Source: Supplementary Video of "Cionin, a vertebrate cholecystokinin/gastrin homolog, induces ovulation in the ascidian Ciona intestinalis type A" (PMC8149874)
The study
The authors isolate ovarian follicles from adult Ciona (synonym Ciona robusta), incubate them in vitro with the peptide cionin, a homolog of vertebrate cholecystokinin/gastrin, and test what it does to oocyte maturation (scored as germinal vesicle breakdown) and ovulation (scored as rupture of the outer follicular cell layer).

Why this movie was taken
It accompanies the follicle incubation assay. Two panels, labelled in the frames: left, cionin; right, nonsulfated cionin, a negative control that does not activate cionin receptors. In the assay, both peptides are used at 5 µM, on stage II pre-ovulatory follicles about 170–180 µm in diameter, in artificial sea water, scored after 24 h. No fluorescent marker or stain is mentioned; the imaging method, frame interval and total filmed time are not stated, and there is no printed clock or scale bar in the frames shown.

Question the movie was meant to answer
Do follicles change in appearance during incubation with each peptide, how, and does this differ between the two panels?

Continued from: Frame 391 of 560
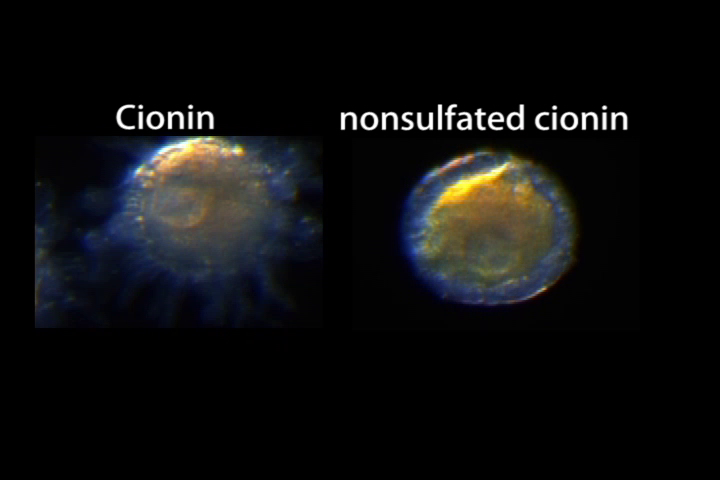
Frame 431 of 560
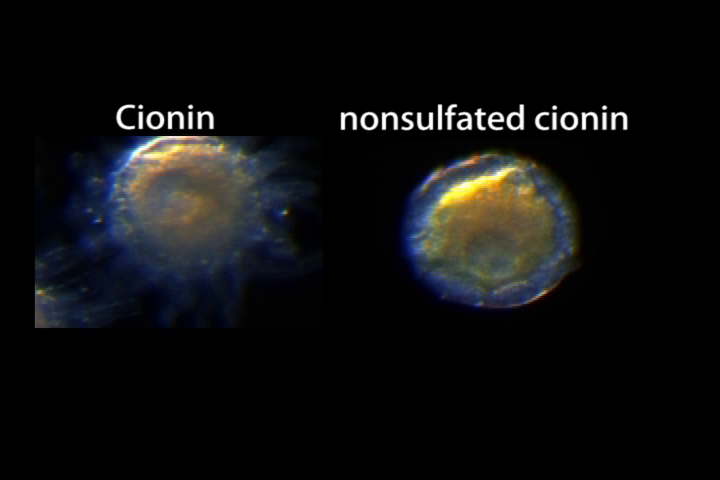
Under cionin, the ovulated oocyte probably still has its germinal vesicle, although its view becomes poor. The continuous border becomes uneven and the interior mottled; by the end a bright, granular patch lies within a broad, dark, soft-edged area. Nuclear envelope failure could look like this, but a rounded outline with a dark upper margin can still be traced around the patch, and the beads on the egg's surface shift in the same steps. Rotation or refocusing is therefore likelier than breakdown.

Along the upper edge, a thin bright line increasingly stands off the yolk across a dark gap. This is probably the vitelline coat over the perivitelline space, though turning may simply expose it. The inner follicular cells remain extended. The neighbour's edge returns low in the view with long, fine, radiating strands that reach toward the egg, so it too bears spread follicular cells, as expected if it has ovulated.

The nonsulfated-cionin follicle keeps its outer layer and its germinal vesicle becomes somewhat clearer. The point on its flank becomes a small, translucent bulge beyond the rim; a bleb, a follicular cell pushing outward or attached debris could each look like this.

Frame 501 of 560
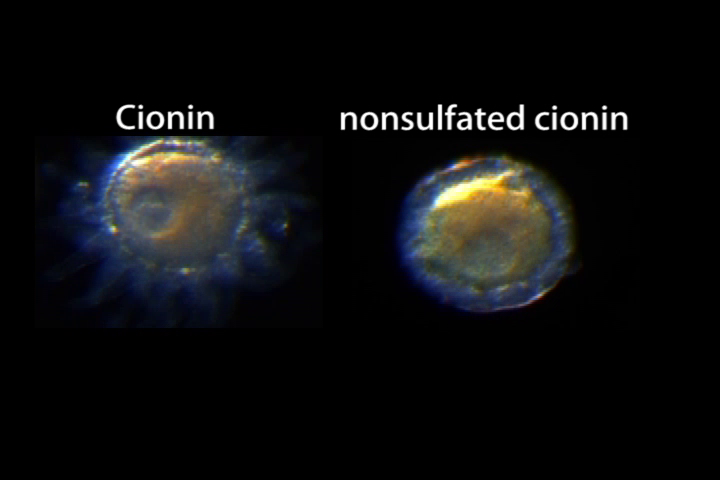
Under cionin, the ovulated oocyte still has its germinal vesicle: the mottled patch gives way early to a clear area with a bright lower border, which becomes a broad oval and then a smaller circle. The nucleus also ends nearer one flank. Germinal vesicles in other oocytes often move to the cortex before breakdown, but this egg is turning, so true migration is not shown. The pale band across its upper part at the end could be overlying yolk or an envelope fold.

The yolk is now separated from a thin beaded line by a dark gap along much of the upper edge and one flank. This strengthens the case for a vitelline coat over a perivitelline space. The gap is somewhat wider by the end, roughly a tenth of the egg's radius growing to about a sixth, although a different face of the egg may account for part of that. Inner follicular cells radiate from this coat around most of the visible egg.

The nonsulfated-cionin follicle keeps its outer layer around the oocyte; its germinal vesicle dims only at the end, probably through focus. The translucent bulge on its flank enlarges into a rounded lobe while the rest of the rim stays smooth, so it is not general loosening and no oocyte is emerging. The clear contrast remains ovulation, not nuclear breakdown.

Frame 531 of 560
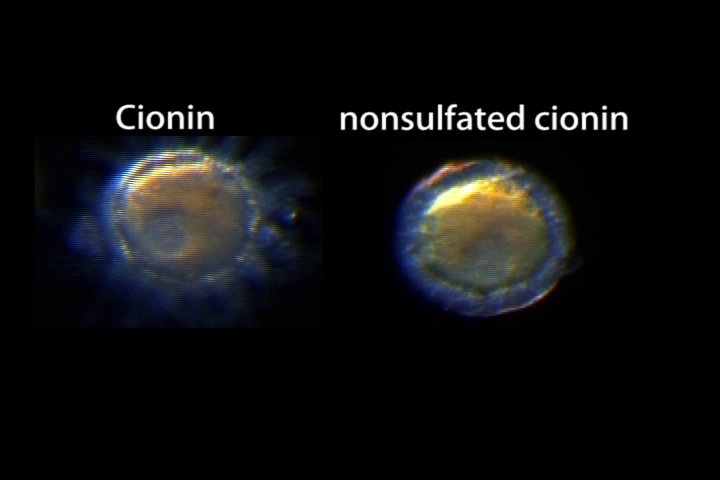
Under cionin, the ovulated oocyte remains in prophase I with its germinal vesicle still present, so nuclear breakdown has not visibly followed ovulation this late in the movie. The pale band across the nucleus disperses and a broad, rounded clear area with a bright lower border takes its place, making overlying yolk or the angle of view likelier than a lasting envelope fold. The border softens at the end, but image combing blurs that frame, so this is not evidence of dissolution. The nucleus stays off-centre without moving closer to the cortex, giving no support for migration.

The probable vitelline coat stands a little farther from the yolk along the upper edge than before, so the perivitelline space is probably still widening. Swelling of the space or slight shrinkage of the oocyte would each do this, and turning may add to it. The follicular cells still radiate from the coat.

The nonsulfated-cionin follicle keeps its outer layer, with the small translucent lobe still attached to its flank. Its germinal vesicle becomes hard to trace, which could be focus, as in earlier dimming, so breakdown there is neither shown nor excluded.

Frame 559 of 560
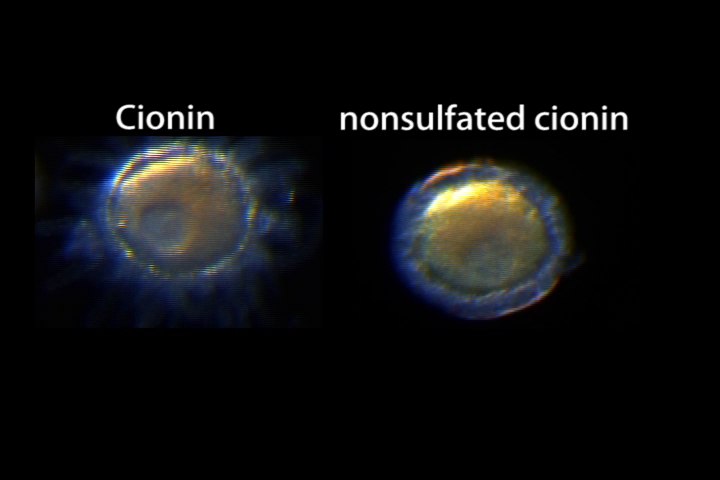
Under cionin, the ovulated oocyte ends the movie still in prophase I. Its germinal vesicle is round and off-centre again, with a dark upper margin and bright lower border that persist across the interval, confirming that the last softening was optical. The gap between yolk and probable vitelline coat ends clearly open, and the inner follicular cells still radiate outward, so the egg seems to have settled into a stable post-ovulatory state.

The nonsulfated-cionin follicle remains enclosed by its outer layer, apart from the translucent lobe on its flank, which has grown to roughly a tenth of the follicle's width. No yolk enters it, so it is not the start of extrusion as the cionin follicle showed it, though a tiny local opening in the layer cannot be excluded. A faint, rounded, paler area becomes traceable low in its yolk, probably the germinal vesicle, so the last dimming gives no reason to infer breakdown.

The lasting contrast is therefore release of the oocyte from its outer layer only under cionin, probably in both follicles in view, consistent with receptor activation driving ovulation. In the oocyte followed throughout, ovulation did not require nuclear breakdown. With so few follicles and no clock, the movie cannot exclude later maturation or breakdown in others.

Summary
An ascidian oocyte grows inside test cells, a vitelline coat, inner follicular cells and an outer follicular layer. Ovulation opens that outer layer; maturation separately dissolves the germinal vesicle. The movie has no clock, so times are frames, and most pictures are shown twice, so sudden changes may have taken minutes or longer.

At frame 9 both follicles are closed and their oocytes nucleated. Under cionin, the wrappings deform reversibly and seem to separate into sheets (frames 51–137). By about 154–167 the outer layer is open on one flank and the oocyte pushes out as a lobe, its follicular cells already uncovered; it is oblong by 179. The last continuous strip breaks around 180 and the trailing cap is gone by 184. Weakening by matrix proteolysis, which opens this layer in other Ciona follicles (PMC6786877), with stored tension or contraction supplying force, would explain the sequence; neither is shown directly. The freed oocyte rounds up, and its inner follicular cells splay into petals by 295. A gap, probably the perivitelline space, widens late on. The germinal vesicle persists to 559; each apparent loss reversed. The neighbouring follicle probably ovulates too (about 284–310). The nonsulfated-cionin follicle stays enclosed throughout.

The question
Yes: follicles change in appearance under both peptides, but very differently. The cionin follicle opens, extrudes its oocyte and loses its outer layer (frames 154–184), then displays radiating follicular cells (to 559). Its neighbour follows a similar order: yolk pushing between two rim ends (300–306), a brief cap (308), then uncovered cells (310 on), though mostly out of view. The nonsulfated-cionin follicle keeps its rounded envelope, with a wider clear zone around the yolk, varying nuclear clarity and a small lobe growing from its rim. The movie answers clearly for these follicles and only partly for the peptides, with two cionin follicles and one control in view. Neither fully visible oocyte shows convincing germinal vesicle breakdown, although the control's nucleus is too faint late on to judge firmly. Later breakdown cannot be excluded. Receptor dependence is consistent with the control, not proven.

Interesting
First, the germinal vesicle moves into the leading lobe and survives extrusion (frames 154–211). In a spontaneously ovulating Ciona follicle, breakdown came before rupture (PMC6786877), so the order here is notable. Cytoplasmic flow could carry the nucleus. I am confident about survival, less so about flow. Labelled nuclear envelope and tracked yolk granules, with and without Cdk1 inhibition, would test this.

Second, the inner follicular cells lie flat until uncovered, first on the lobe and then elsewhere, and extend gradually (211–295). The layer may restrain them mechanically, or cionin may change their shape or adhesion; a review places its ovarian receptor in these cells (PMC8936170). The sequence is clear, the cause is not. Removing the outer layer by hand without cionin would separate these.

Third, the control is not inert. A clear zone widens between yolk and rim (9 versus 179–559), and a translucent lobe emerges from its rim at about 386 and grows to roughly a tenth of the follicle's width. Perivitelline swelling or oocyte shrinkage could occur without ovulation; the lobe may be a bleb, a follicular cell pushing out, or debris. I am confident that both are visible, not about their cause, since rotation could contribute. Time-lapse volume imaging with a membrane dye, including peptide-free follicles, would test them.

